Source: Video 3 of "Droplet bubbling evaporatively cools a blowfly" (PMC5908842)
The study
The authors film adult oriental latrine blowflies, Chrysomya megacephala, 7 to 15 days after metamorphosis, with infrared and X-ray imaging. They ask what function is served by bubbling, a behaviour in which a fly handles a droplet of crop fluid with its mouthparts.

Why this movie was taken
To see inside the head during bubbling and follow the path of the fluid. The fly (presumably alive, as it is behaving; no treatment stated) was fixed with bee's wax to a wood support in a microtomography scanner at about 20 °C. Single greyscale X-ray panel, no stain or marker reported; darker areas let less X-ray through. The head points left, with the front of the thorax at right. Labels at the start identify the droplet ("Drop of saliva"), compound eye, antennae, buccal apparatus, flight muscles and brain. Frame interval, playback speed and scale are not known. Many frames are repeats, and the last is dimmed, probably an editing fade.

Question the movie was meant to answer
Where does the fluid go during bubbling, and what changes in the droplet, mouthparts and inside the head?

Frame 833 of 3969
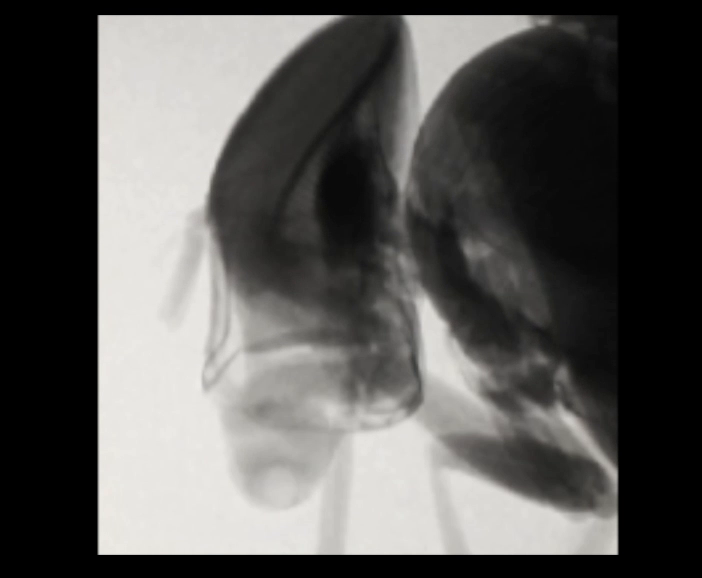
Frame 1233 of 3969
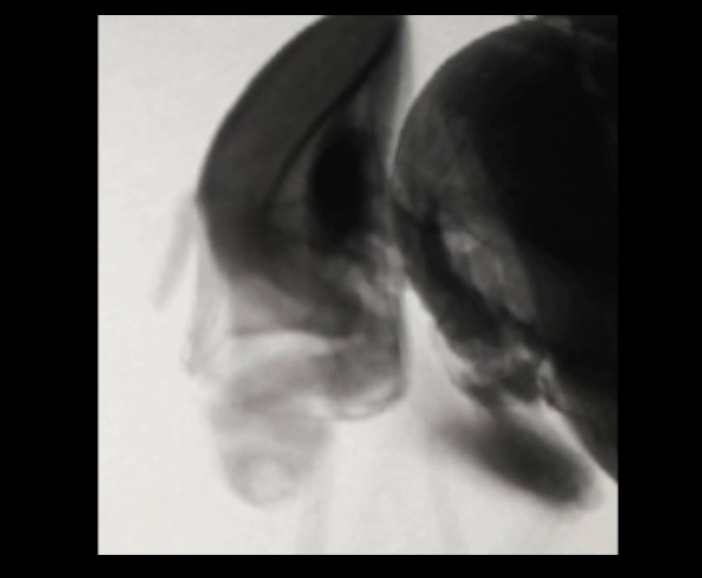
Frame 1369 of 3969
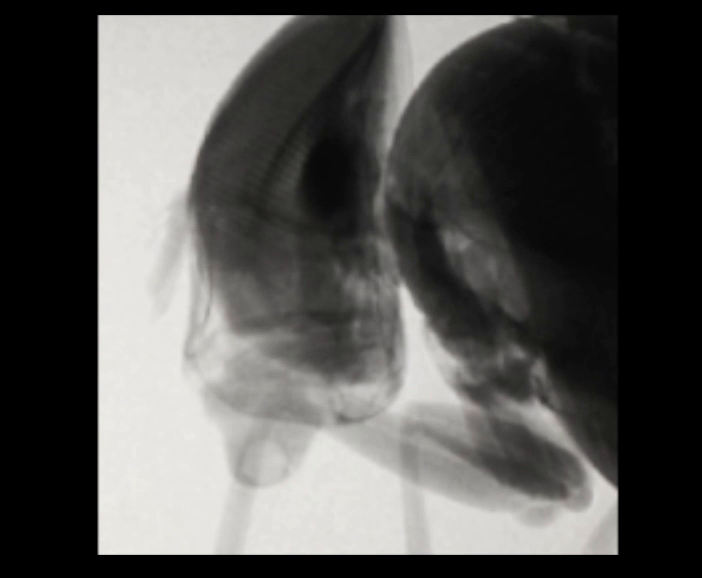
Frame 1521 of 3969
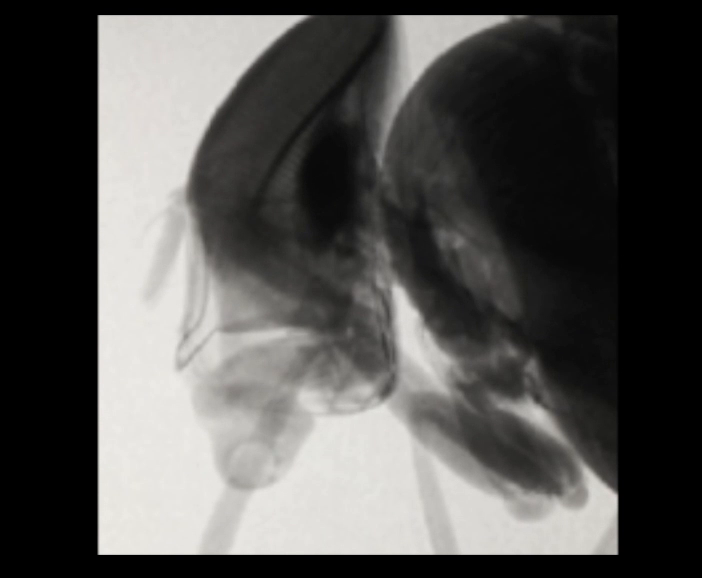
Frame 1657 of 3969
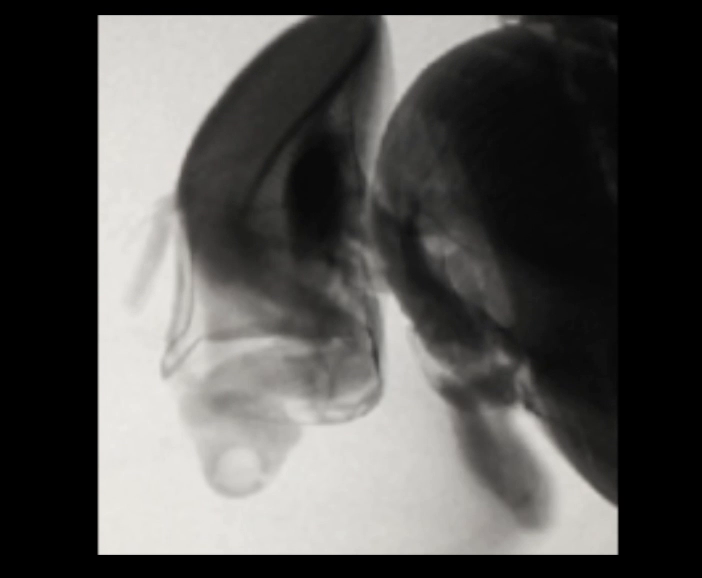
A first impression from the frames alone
Drop loss and internal filling separate after about frame 2465. Seen: most drop absorbance is lost before about frame 2465, whereas strong internal filling and clearing continue afterwards (about 2590-2650, 3030-3220, 3640-3770) with no measurable loss or regrowth of the drop. Inference: one event cannot stand for one swallow. Either liquid shuttles between foregut and crop without reaching the mouth, or the internal cycle is not drop fluid. The early loss could then be evaporation, gradual swallowing, or both.

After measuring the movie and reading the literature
Fly's head fills without draining its mouth droplet
In an X-ray film of one blowfly holding a droplet, a dark body below the brain swelled and cleared seven times; in three of the four fillings that could be compared cleanly the droplet did not shrink, and a pale patch in the thorax brightened at all seven clearings.

A blowfly holding a droplet was filmed by X-ray, and the authors read a darkening below the brain as drop fluid moved into the oesophagus. The first reader saw most of the droplet lost before about frame 2465 while strong internal filling continued. The limits come first: this is one fly, without volume calibration, and legs or pose leave three of seven events without a usable comparison of the drop before and at filling. The cause of the internal cycle is untested.

The drop loss is real. The droplet contains a gas bubble of nearly constant size, and liquid thins around it. Film absorbance falls from 0.13 before frame 1200 to 0.037 by 2500 and then barely changes. Gas holds the late outline, so outline size cannot report small losses; the integral suggests some later loss.

The internal body is also real. It appears and clears seven times in nearly one place. In three of the four usable fillings the drop does not shrink, including one well before 2465, so separation is not confined to the late part. In that cleanest event the body gains 795 units and loses 1,266, while the drop box stays at 3,050-3,099; an equal transfer would be 21 standard deviations. In five of five clearings the film does not regrow. Pooled over leg-still windows, drop change per unit of body change is -0.01 to -0.04, where one-for-one transfer predicts -1.

One event speaks against full separation. In the fourth, the drop lost 162 units as the body gained about 528. The third and fourth events both lie in the period of fastest loss, so drop liquid may contribute there. One late window length also gives a small negative slope of -0.08.

Looking for another source, I tracked a lucent patch in the thorax. It brightens at all seven clearings, and its trace follows the body (peak r 0.69; shifted null at most 0.50), while an eye reference does not. Its lead exceeds one sample in only two events, and it also darkens at times without clear filling. Inference: crop liquid surges into the head foregut and retreats, or haemolymph and air shift between thorax and head. Blowflies are cited as having periodic heartbeat reversals; I could not open the primary papers.

So the observation is partly confirmed. That one internal event does not stand for one swallow is supported in this fly; which alternative is true stays open. Filming thorax, abdomen and head together after a contrast-labelled meal would decide: contrast entering the body means foregut liquid; unlabelled change locked to heartbeat means haemolymph.

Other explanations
1. Drop is drawn in at each filling (paper's caption). Against: flat in 3 of 4 usable fillings, pooled slope near 0, and at E6 the body gains about 1,660 units (part is pose) while the whole drop below the labellum is 654. For: E4 lost 162 units at filling; E3 and E4 lie in the loss period; E1, E3 and E5 lack a usable comparison. As the main source in general: 0.1; as a contributor in E3-E4: about 0.4.
2. Pose, legs or exposure. Against: registered lump, eye reference unrelated (r 0.08), leg-still windows. For: frames 1285-1375 and 2135-2275 are contaminated, E6 is inflated, and the head-box slope exceeds 1. As main cause: 0.05.
3. Display nonlinearity. Can alter the volume ratio, cannot by itself flatten the drop; a threefold inflation would still predict a slope near -0.3, outside the pooled intervals.
4. Gas bubble holds the outline, so late outline size hides small losses. True; film absorbance was used for that reason, but small late losses remain possible.
5. Muscle or organ movement instead of fluid: not excluded, about 0.1.

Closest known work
Nearest: PMC5908842 (opened; source). Same movie and same darkening, opposite reading (drop fluid moving in), not quantified. Left as new: the measured lack of drop change in 3 of 4 usable fillings, and the thoracic patch changing with the body at 7 of 7 clearings.
PMC11418177 (opened, passages; hawkmoth ventilation, X-ray video): says periodic heartbeat reversals occur in several insect orders and continue in flight in Calliphora, and lists Wasserthal 1999 and 2014 on haemolymph transport, tracheal ventilation and cardiogenic breathing in resting Calliphora. By title these match mechanism (b); I could not find or open them (searches 29, 33, 38), so the thoracic cycle may well be known. Differs: no droplet handling, no body below the brain.
PMC3841069 (opened, passages; Phormia crop muscle): crop pumps and sphincters can send liquid to midgut or mouth, making (a) possible; no head imaging.
PMC5861067 (opened, passages; mosquito drinking): head-pump filling by X-ray intensity; drinking, not bubbling.
PMC2944847 (abstract only): mosquito abdominal contractions move haemolymph.

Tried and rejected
First registration failed when the landmark left the search field; replaced by a padded tracker. First bubble fit gave no output. Whole-movie drop integrals rejected as volume traces because legs make steps of several hundred units. Absolute volume and evaporation rate not attempted: no scale, humidity or beam calibration. Transfer from the rear proboscis to the body not supported: the wider box gains too. Frame 2465 as a change point for coupling rejected: slopes are near zero before and after. Results against my reading: E4 drop fall of 162; borderline negative slope after 2465 in one window length; labellum box rising with the body in E2; thoracic darkening without clear filling.

